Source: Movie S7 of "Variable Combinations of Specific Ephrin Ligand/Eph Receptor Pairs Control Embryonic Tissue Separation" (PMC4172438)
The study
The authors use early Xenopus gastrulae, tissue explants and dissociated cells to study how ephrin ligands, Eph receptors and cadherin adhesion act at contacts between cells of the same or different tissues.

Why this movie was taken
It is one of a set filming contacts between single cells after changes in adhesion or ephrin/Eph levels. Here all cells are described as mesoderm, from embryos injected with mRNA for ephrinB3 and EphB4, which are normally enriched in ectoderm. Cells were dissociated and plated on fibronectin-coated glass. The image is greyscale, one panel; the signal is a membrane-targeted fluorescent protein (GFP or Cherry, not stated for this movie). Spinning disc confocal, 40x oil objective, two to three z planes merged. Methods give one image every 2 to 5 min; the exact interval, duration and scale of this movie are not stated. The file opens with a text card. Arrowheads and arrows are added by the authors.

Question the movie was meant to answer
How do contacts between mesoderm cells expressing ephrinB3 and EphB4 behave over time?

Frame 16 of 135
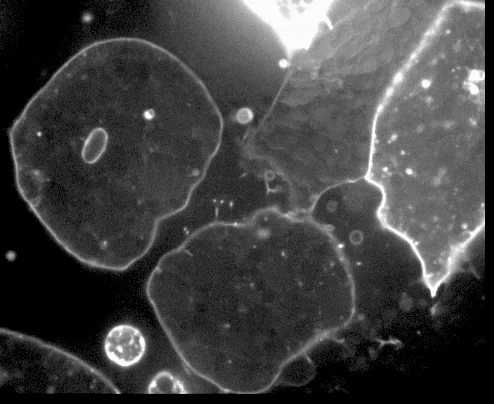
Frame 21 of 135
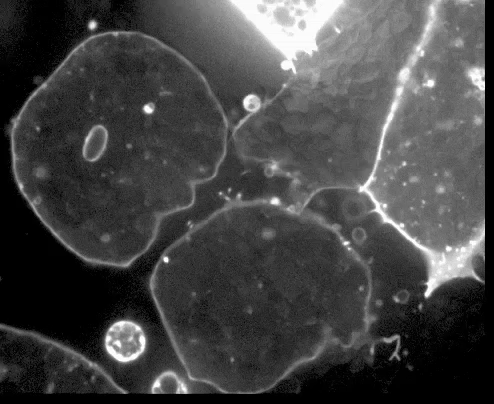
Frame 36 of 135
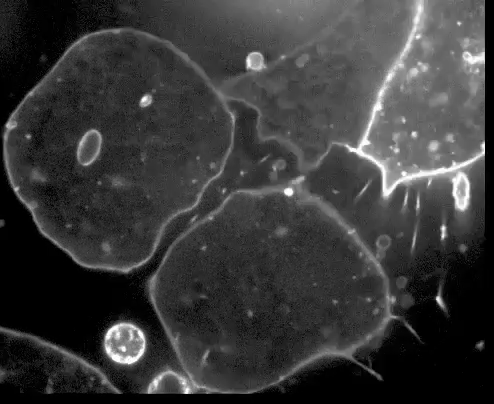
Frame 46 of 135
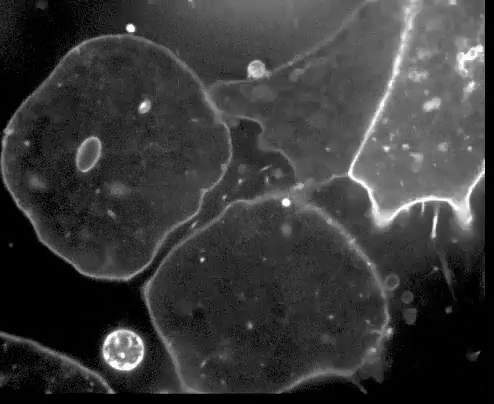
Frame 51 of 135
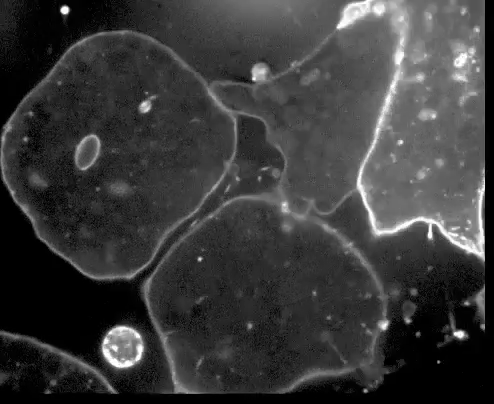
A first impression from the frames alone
The line that never opens may be a stable cell–cell contact, or one cell's body edge over its own sheet. Seen: the line persists throughout while contacts on the lamella's other margin open and close. Its upper half is beaded for much of the record and its lower end stays at a sharp corner. From about 92 the lamella is a closed strip that meets the right cell's free edge only at corners. The strip and its free margin are as dim as the left and lower cells, while the right body is much brighter. A saturated mass above the lamella is present until 35. Inference: if a dimmer cell owns the strip, equally injected neighbours would hold one stable contact beside cycling ones, which would challenge uniform repulsion. The one-cell reading is still favoured because no separate body is visible after 36, the authors assign these contacts to the right cell, and thinness alone explains the dimness.

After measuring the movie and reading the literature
One contact holds while a nearby one opens
In one film of frog mesoderm cells given extra ephrinB3 and EphB4, a bright line is most likely the contact between a bright cell and a separate dimmer cell, and it shows no opening in any of 17 images while the dim cell's contact with another neighbour opens and closes; why it holds was not tested.

The question is whether the bright line at the right of Movie S7 is a contact between two cells or one cell's body edge over its own sheet. What cannot be tested comes first: the file has no z-stack, no second colour and no nuclear or cadherin marker, so ownership is inferred and the cause is untested.

The record holds 17 different images. The line shows no second edge and no dark gap in any of them (0 of 890 rows), while the same edge test finds separated margins between the strip and the left cell in all 12 images tried. The control used a wider search, gaps under about 4 pixels would be missed, and the dark-gap version is weak early. Openings between images or at other heights remain possible.

The strip is most likely a separate dim cell, at about 90%. Its free margin (87-115) matches the left and lower cells, while the right cell's free edge is 238-247. Brightness drops sharply where the outlines meet in four of five traces. The right cell's one clear thin foot is brighter than its body. Figure 5G shows the same field flipped, and in two of three panels a dim line within the grey region meets the bright cell's edge as a T. I therefore reverse the first reader's preference. Against this, the line is not brighter than the free edge, its beading is not exceptional, and the strip's interior is brighter than its neighbours'.

One contact thus held while the dim cell parted from the left cell. Its contact with the lower cell also becomes continuous from about 101-106, so the contrast is between one held and one cycling contact.

This hardly challenges the paper. It counts 68 events in 88 cells, reports reduced but not abolished aggregation and proposes a threshold between adhesion and repulsion. Figure S7 adds nothing on this condition. In cultured EphB2 cells, 47% or 67% of like-like collisions cause collapse, so mixed outcomes are known. Lasting contacts appear by eye in four of four other movies, none of this condition.

What is left as new is one contact the paper does not mention, and an ambiguity in its labels: movie arrows mark the dim margin, figure arrows the bright cell. Unequal mRNA dose, an old large contact and incomplete dissociation all remain open.

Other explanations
ONE CELL, body edge over its own thin sheet (about 10%). For: caption speaks of 'the cell on the right'; line no brighter than free edge; no nucleus seen. Against: T-junction in 2 of 3 Fig 5G panels, corner step in 4 of 5 traces, bright thin parts of that cell.
STRIP BELONGS TO THE SATURATED MASS seen until ~35 (about 10%; still two cells, part of the 90%). For: grey region brightens toward the mass early and in Fig 5G. Against: strip stays closed and dim after the mass is gone.
OPENING MISSED in time, height or below resolution (about 25%): untested.
UNEQUAL DOSE: plausible; tracer levels differ, but tracer need not report ephrin/Eph dose, and the dim cell does part from the left cell.
INCOMPLETE DISSOCIATION or sister cells: plausible, untested; unequal tracer argues weakly against sisters.

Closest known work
Nearest: PMC4172438 (source, opened), same experiment and figure; threshold model and intermediate detachment rate already imply mixed outcomes. Nearest elsewhere: PMC5550979 (passages opened), homotypic EphB2 HEK293 contacts last on average 72 or 45 min and 47% or 67% of collisions lead to collapse; different cells and receptor, not one cell followed with several neighbours. PMC3046958 (passages opened), attachment/detachment at the Xenopus boundary and stable contacts within tissues or when signalling is reduced. PMC5537356 (passages opened), variable cortical stiffness and curved homotypic doublets. PMC8633894 (abstract only), review. Left as new: only the description of this one unmentioned contact, n = 1.

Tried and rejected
One-cell reading favoured by the first reader: judged less likely on Fig 5G and the corner step, not excluded. Thinness as cause of dimness: one counter-example only (frame 26 foot). Beads as junctional accumulations: no excess over other edges. Line as sum of two membranes: came out against or uninformative, since line is below the near-saturated free edge. Row-minimum scan: rejected as insensitive. First corner script gave no output, rerun as a check. Dark-gap threshold: weak early by its own control, so the second-edge test is the main one. 'All contacts on the outer margin cycle': rejected, strip/lower stays joined from 101-106.

